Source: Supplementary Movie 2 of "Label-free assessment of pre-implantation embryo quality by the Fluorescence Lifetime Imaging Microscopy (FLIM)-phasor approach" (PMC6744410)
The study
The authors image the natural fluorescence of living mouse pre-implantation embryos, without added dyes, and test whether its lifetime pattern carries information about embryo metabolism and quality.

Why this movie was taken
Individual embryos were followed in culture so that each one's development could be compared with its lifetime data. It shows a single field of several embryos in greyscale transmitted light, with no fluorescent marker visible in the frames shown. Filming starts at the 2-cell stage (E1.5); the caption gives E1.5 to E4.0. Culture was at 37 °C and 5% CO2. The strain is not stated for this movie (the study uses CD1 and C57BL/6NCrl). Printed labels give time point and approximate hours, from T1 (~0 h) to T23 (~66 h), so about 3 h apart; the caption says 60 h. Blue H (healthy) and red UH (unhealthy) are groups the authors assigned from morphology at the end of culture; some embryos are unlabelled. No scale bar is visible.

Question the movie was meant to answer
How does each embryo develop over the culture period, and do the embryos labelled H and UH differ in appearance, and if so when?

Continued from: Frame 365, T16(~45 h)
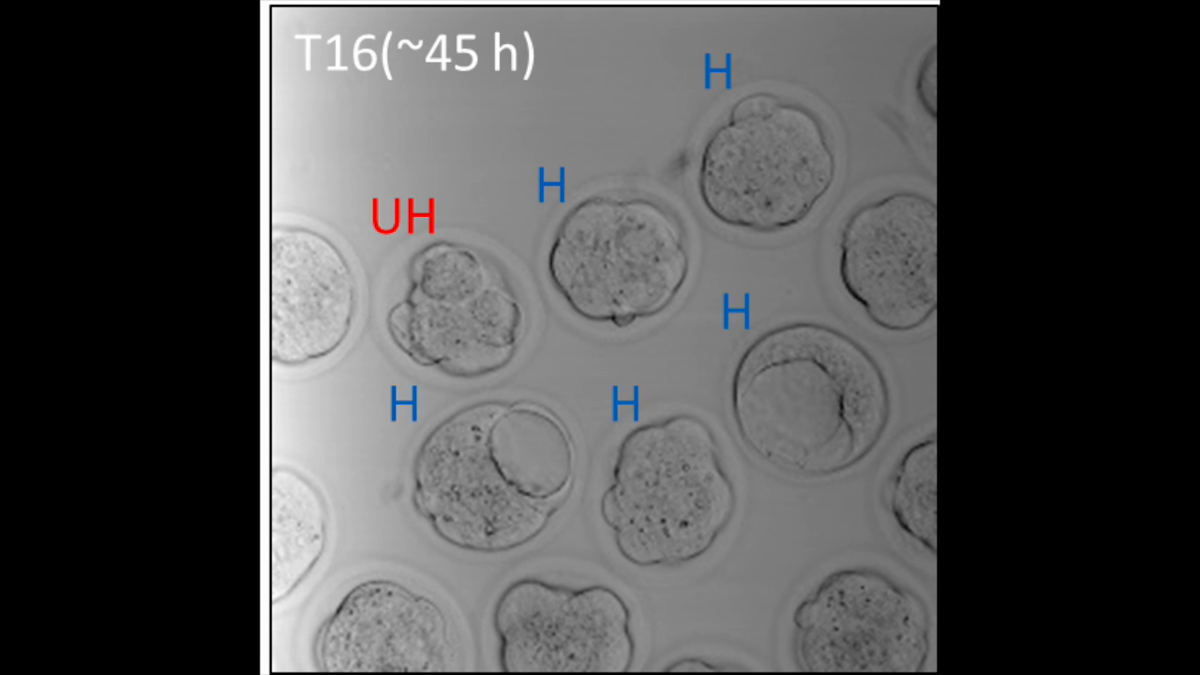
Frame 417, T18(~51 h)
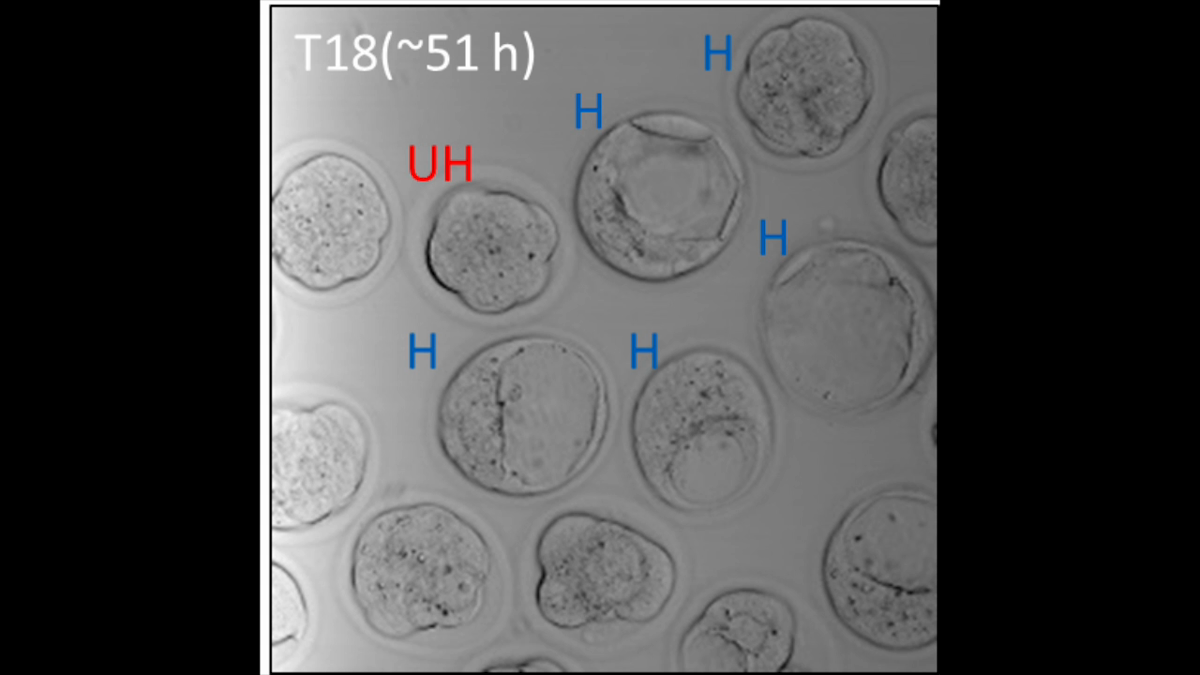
Cavitation has spread from two to four of the five labelled H embryos, so trophectoderm pumping now makes them swell, where cleavage had only subdivided a fixed volume. The H embryo beside UH was a lumpy mass at 45 h, held a faint cavity at 48 h and by 51 h is a broad, expanded blastocyst about 30% wider than at 45 h, its outer cells stretched into thin, angular profiles. The middle H embryo of the lower group was still lobed at 48 h and now has a smooth outline around a smaller cavity. In the two leaders the cavities have enlarged further; in the one below UH, cells are gathered against one side, probably the inner cell mass with its overlying trophectoderm.

UH recompacted by 48 h and remains a lobed mass, which favours mitotic rounding over failed adhesion or fragmentation. It has no visible cavity, but neither does the slowest H embryo, so lacking one does not yet separate the groups. Whether UH can seal and transport fluid is the next test.

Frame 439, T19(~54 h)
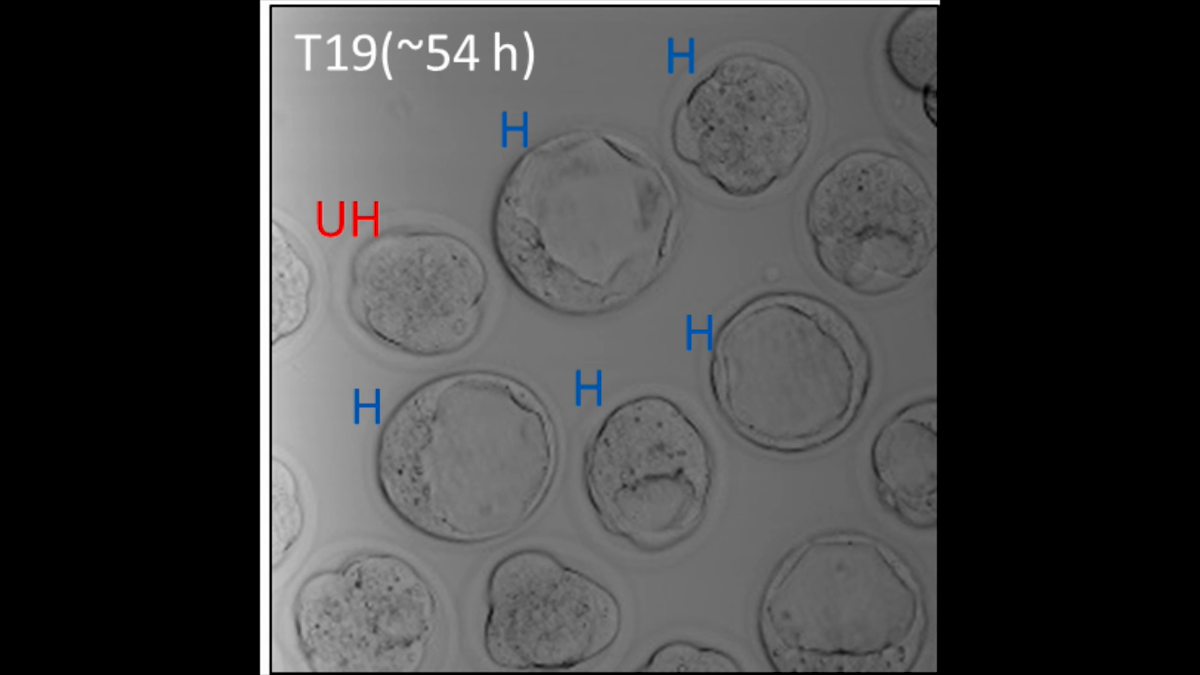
Blastocyst expansion is now uneven, because cavity volume reflects a balance between trophectoderm pumping and leakage through the epithelium. The H embryos beside and below UH have enlarged, and in the latter the probable inner cell mass is a thinner band beside a broader cavity. The middle H embryo of the lower group has shrunk instead, with a flatter cavity and a lobed edge. The first embryo to divide also looks slightly smaller, with a thicker rim around its cavity. These are probably partial collapses: in mouse blastocysts, junctions can give way transiently, for example while trophectoderm cells divide, and the cavity later refills. Rotation or a different focal plane could exaggerate the change, so re-expansion is the test.

UH has a smoother outline with fewer clefts, suggesting tighter contacts, but it has neither enlarged nor opened a visible cavity. The slowest H embryo is still lobed and solid, so cavitation still does not separate the groups.

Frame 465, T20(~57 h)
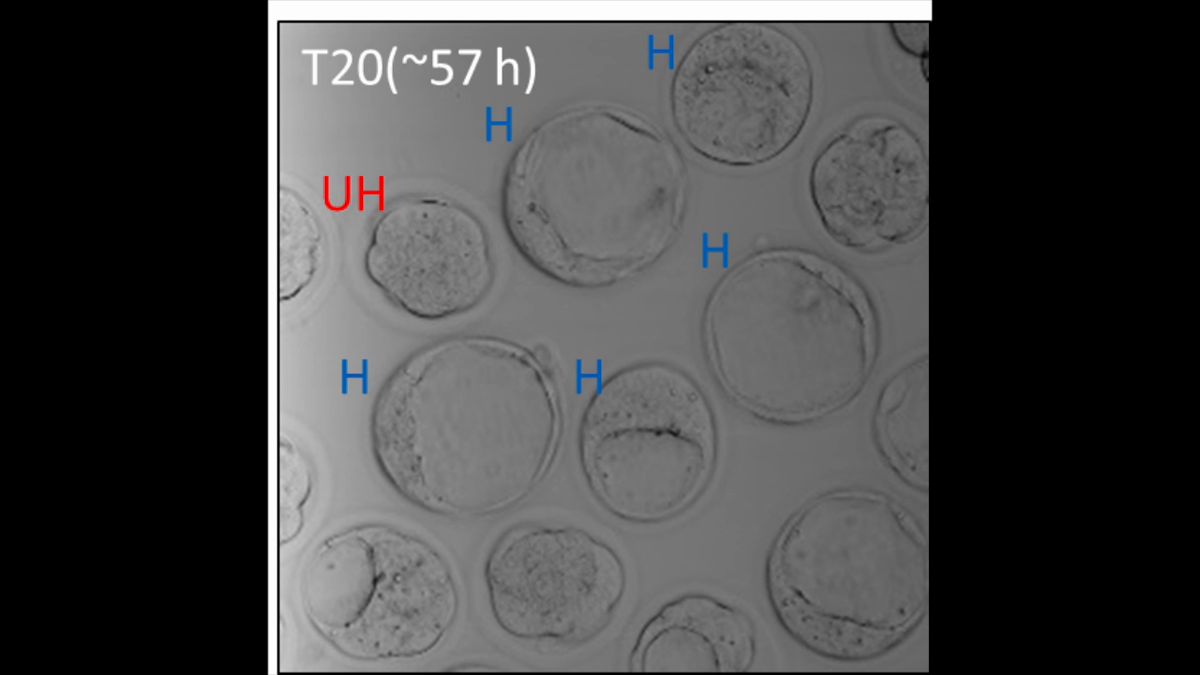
Every labelled H embryo now appears to have begun cavitating, leaving UH as the only labelled embryo without a visible cavity. The slowest H embryo has changed from a lobed, solid mass to a smooth sphere nearly filling its zona, with a curved internal boundary that probably outlines a new cavity. The two H embryos that had shrunk have re-expanded: the middle one of the lower group has a rounder cavity beneath a distinct cap of cells, and the first embryo to divide has a larger cavity and thinner wall. This supports partial collapse followed by resealing and renewed pumping. The H embryo below UH has also swollen, and a small, blurred vesicle sits outside its zona on the side away from the inner cell mass; it may be trophectoderm squeezed through a first breach, or debris. An unlabelled embryo next to the slowest H has lost its cavity and become lobed.

UH is more compact and evenly outlined, so its cells still adhere, but it leaves a wide gap inside the zona. Its outer cells may not yet seal or pump effectively. Because its third cleavage trailed the slowest H by only about 3 h, simple delay remains possible.

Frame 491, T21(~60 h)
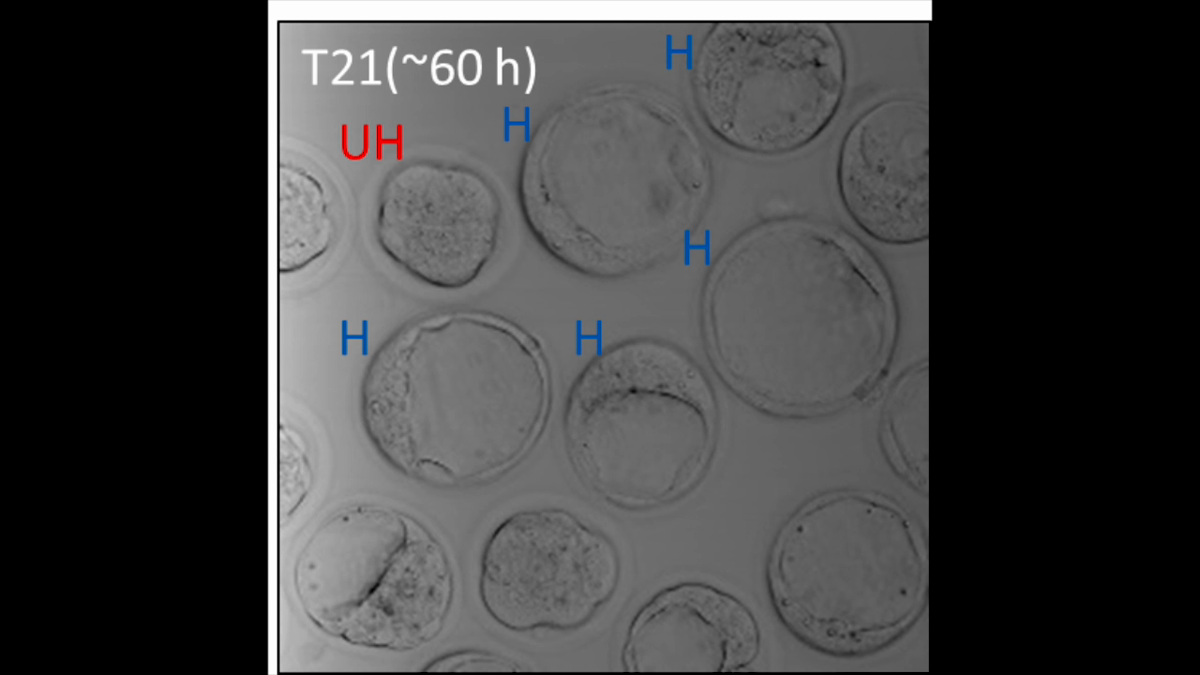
Trophectoderm pumping is still outrunning leakage in most H embryos, and the zona is probably giving way. The first embryo to divide has widened by about 14% in 3 h, and a wedge of tissue now interrupts its zona at one point, with a little granular material outside: probably an early hatching breach. The H embryo below UH has not grown, and a dark spot marks its zona about where the vesicle sat at 57 h, which favours a breach there over debris. Small domes also bulge from its wall into the cavity, probably trophectoderm cells rounding to divide, or folds in a slightly relaxed epithelium.

The slowest H embryo now has a distinct round cavity bordered by cells, confirming the start of cavitation inferred at 57 h. The one beside UH has grown slightly, and the middle one of the lower group has a wider cavity beneath a thinner cell cap. The unlabelled embryo next to the slowest H has changed from lobed back to a smooth sphere with a curved internal outline, so its collapse was probably reversible.

UH remains solid and no larger, still leaving a wide gap inside its zona. It now trails the slowest H embryo by at least 3 h at cavitation, close to their earlier gap, so delay is weakened but not excluded.

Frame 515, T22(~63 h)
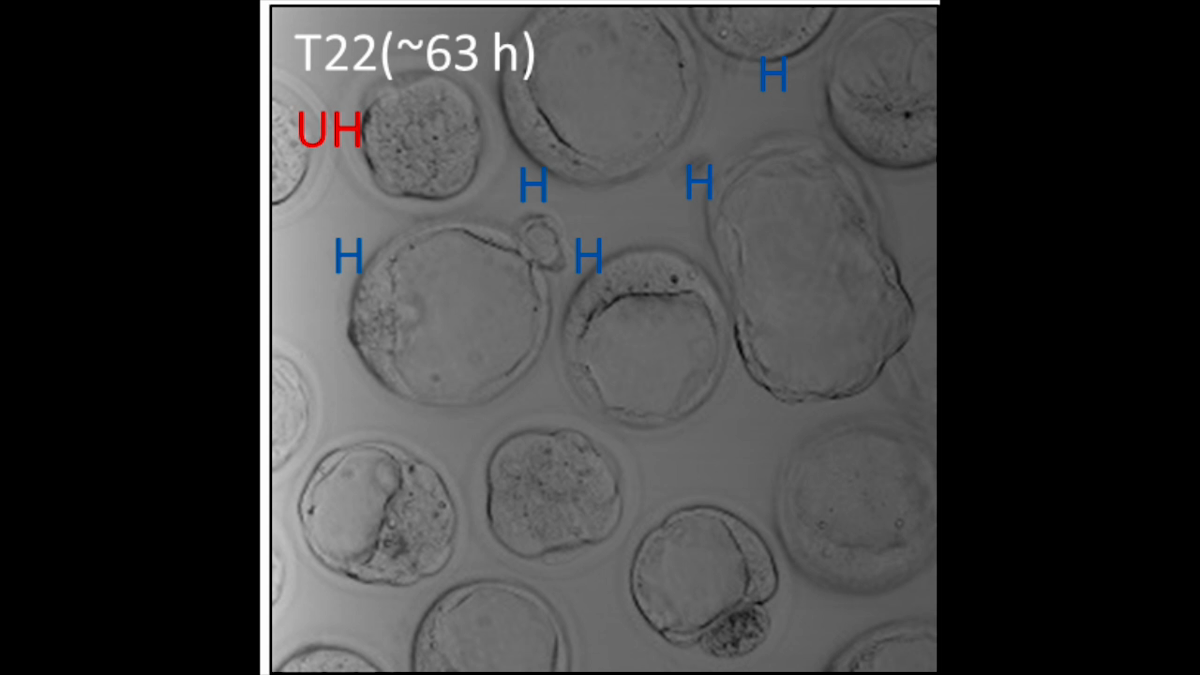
Hatching is now plain in the two leading H embryos, each at about the place where its zona looked breached at 60 h. The H embryo below UH has pushed a larger vesicle out through a narrow neck, probably a trophectoderm bleb. The first embryo to divide has changed from a sphere to a long, lobed sac whose crinkled edge bulges on the side of the earlier wedge, and the faint shell around its upper part suggests it is partway out. In mouse, cavity pressure thins the zona while trophectoderm proteases weaken it; neither force nor enzyme activity is measured here.

The middle H embryo of the lower group is still enclosed, with a slightly larger cavity and a flatter cell cap. The H embryo beside UH remains expanded, but the slowest H is mostly out of view.

UH is still solid and no larger, in an intact zona. At least 6 h behind the slowest H's first cavity, twice their third-cleavage gap, UH now looks less like a merely delayed embryo. Its coarser granularity could be stress or focus.

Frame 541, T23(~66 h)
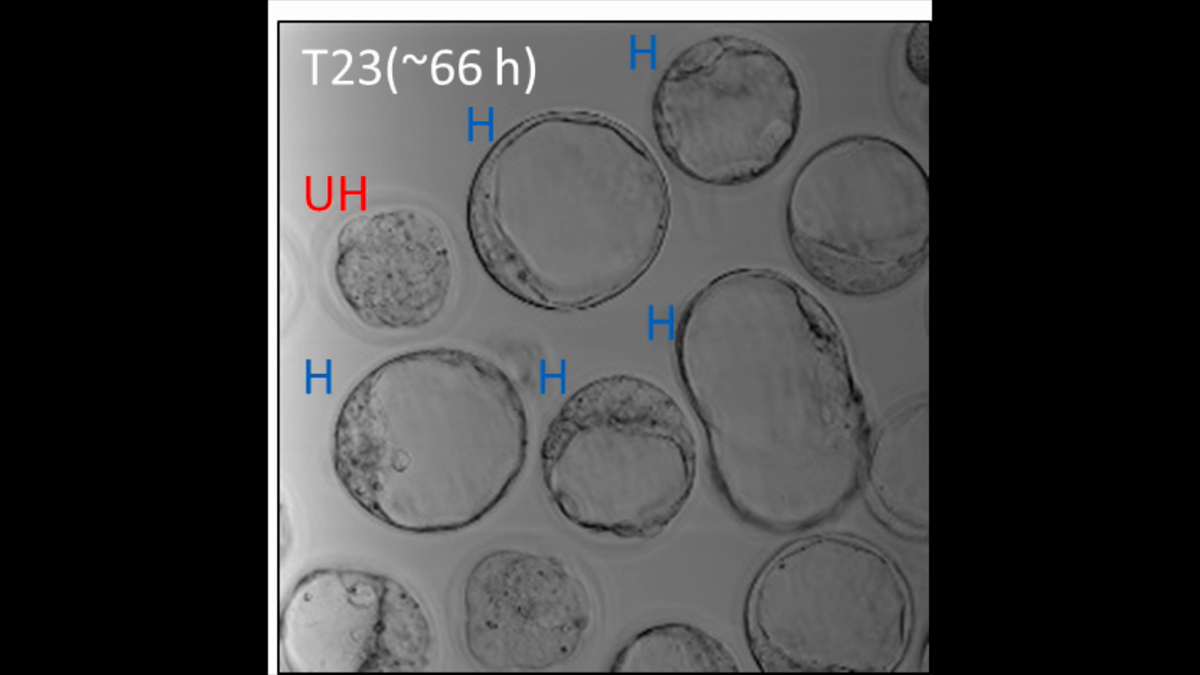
Every labelled H embryo is now a blastocyst, while UH still shows no cavity. The slowest H embryo, back in view, holds a broad cavity with only a thin wall and a few cells bulging inward, so its late start did not prevent an effective trophectoderm. The first embryo to divide has lost its crinkled edge and is a taut, slightly waisted sac, probably refilled after fluid loss; its shape fits partial hatching, but the zona boundary is unclear. The vesicle outside the H embryo below UH is now at most a blur, so that hatching cannot be followed. The middle H embryo has a smaller cavity, thicker cell cap and uneven rim, probably another partial collapse.

UH remains solid, granular and unexpanded, at least 9 h behind the slowest H's cavitation, making failed sealing, pumping or trophectoderm maturation likelier than simple delay. Late second cleavage was its early difference, failure to cavitate its clearest, but one UH embryo cannot establish a rule.

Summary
Mouse embryos first divide a fixed volume, then seal an outer epithelium, the trophectoderm, which pumps fluid to form a blastocyst. All embryos seen whole began with two cells. The labelled H embryos completed or began second cleavage by about 12 h; UH followed between 15 and 18 h. The two leaders started third cleavage by 18 h and compacted by about 21–24 h. Leaders, UH and the slowest H later loosened and recompacted, probably as cells rounded for fourth cleavage. UH compacted at 36–39 h.

Cavities were clear in the leaders by 45 h, in four H embryos by 51 h, and in the slowest H by 57–60 h. Known drivers are Na⁺/K⁺-ATPase transport and tight junctions, neither measured here. Cavities enlarged but sometimes shrank and refilled. Probable hatching began in the leaders at 57–60 h, with a small vesicle outside one zona and a wedge interrupting the other, and was plain at 63 h. At 66 h all five H embryos were blastocysts, one a waisted sac like the figure-of-eight hatching described in mouse (PMC5383253), while UH remained a solid mass in its zona.

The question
The movie answers partly. Development is clear for each labelled embryo. UH looked like H embryos at T1 and became the only labelled embryo undivided at T5–T6 (12–15 h), the earliest difference, but one of timing rather than damage. It reached four cells, compacted and recompacted, and like the slowest H still lacked a cavity at T19. From T20 (57 h), UH alone among labelled embryos lacked a cavity, and T23 shows the strongest contrast. This fits the authors' caption, which describes UH embryos as arrested at late compaction. With one UH embryo, labels assigned from final morphology, 3 h sampling and a single focal plane, the movie cannot show that early delay predicts failure or identify a metabolic cause.

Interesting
1. The unlabelled embryo below the lower H group was also still two-celled at 15 h and ended solid, without a cavity. Late second cleavage may mark poor potential, but confidence is low: an unlabelled embryo cut by the field edge beside UH had begun second cleavage by 9 h and its visible part still showed no cavity at 63 h, whereas one next to the slowest H cleaved only at 12–15 h and became a blastocyst. Timing cleavage in many embryos, blind to outcome, would test this.

2. UH adhered but did not cavitate; at 66 h its cell mass was perhaps 5% narrower than at 57–63 h, within the range of a focus change. Adhesion may be intact while polarity, sealing or pumping fails; confidence is moderate for the uncoupling, low for cause and shrinkage. CDX2, ZO-1 and Na⁺/K⁺-ATPase staining, dye-exclusion and cell-death assays would separate these, with 3D imaging to exclude a hidden small cavity.

3. Several blastocysts shrank, and some refilled within about 3 h. The middle lower H lost about 10% of its diameter between 51 and 54 h, had regained it by 57 h, and shrank again by about 9% between 63 and 66 h. Junctions may leak briefly as cells divide; confidence is moderate for the volume changes, low for the mechanism. Minute-scale 3D imaging with membrane and chromatin reporters could show whether mitosis precedes collapse.

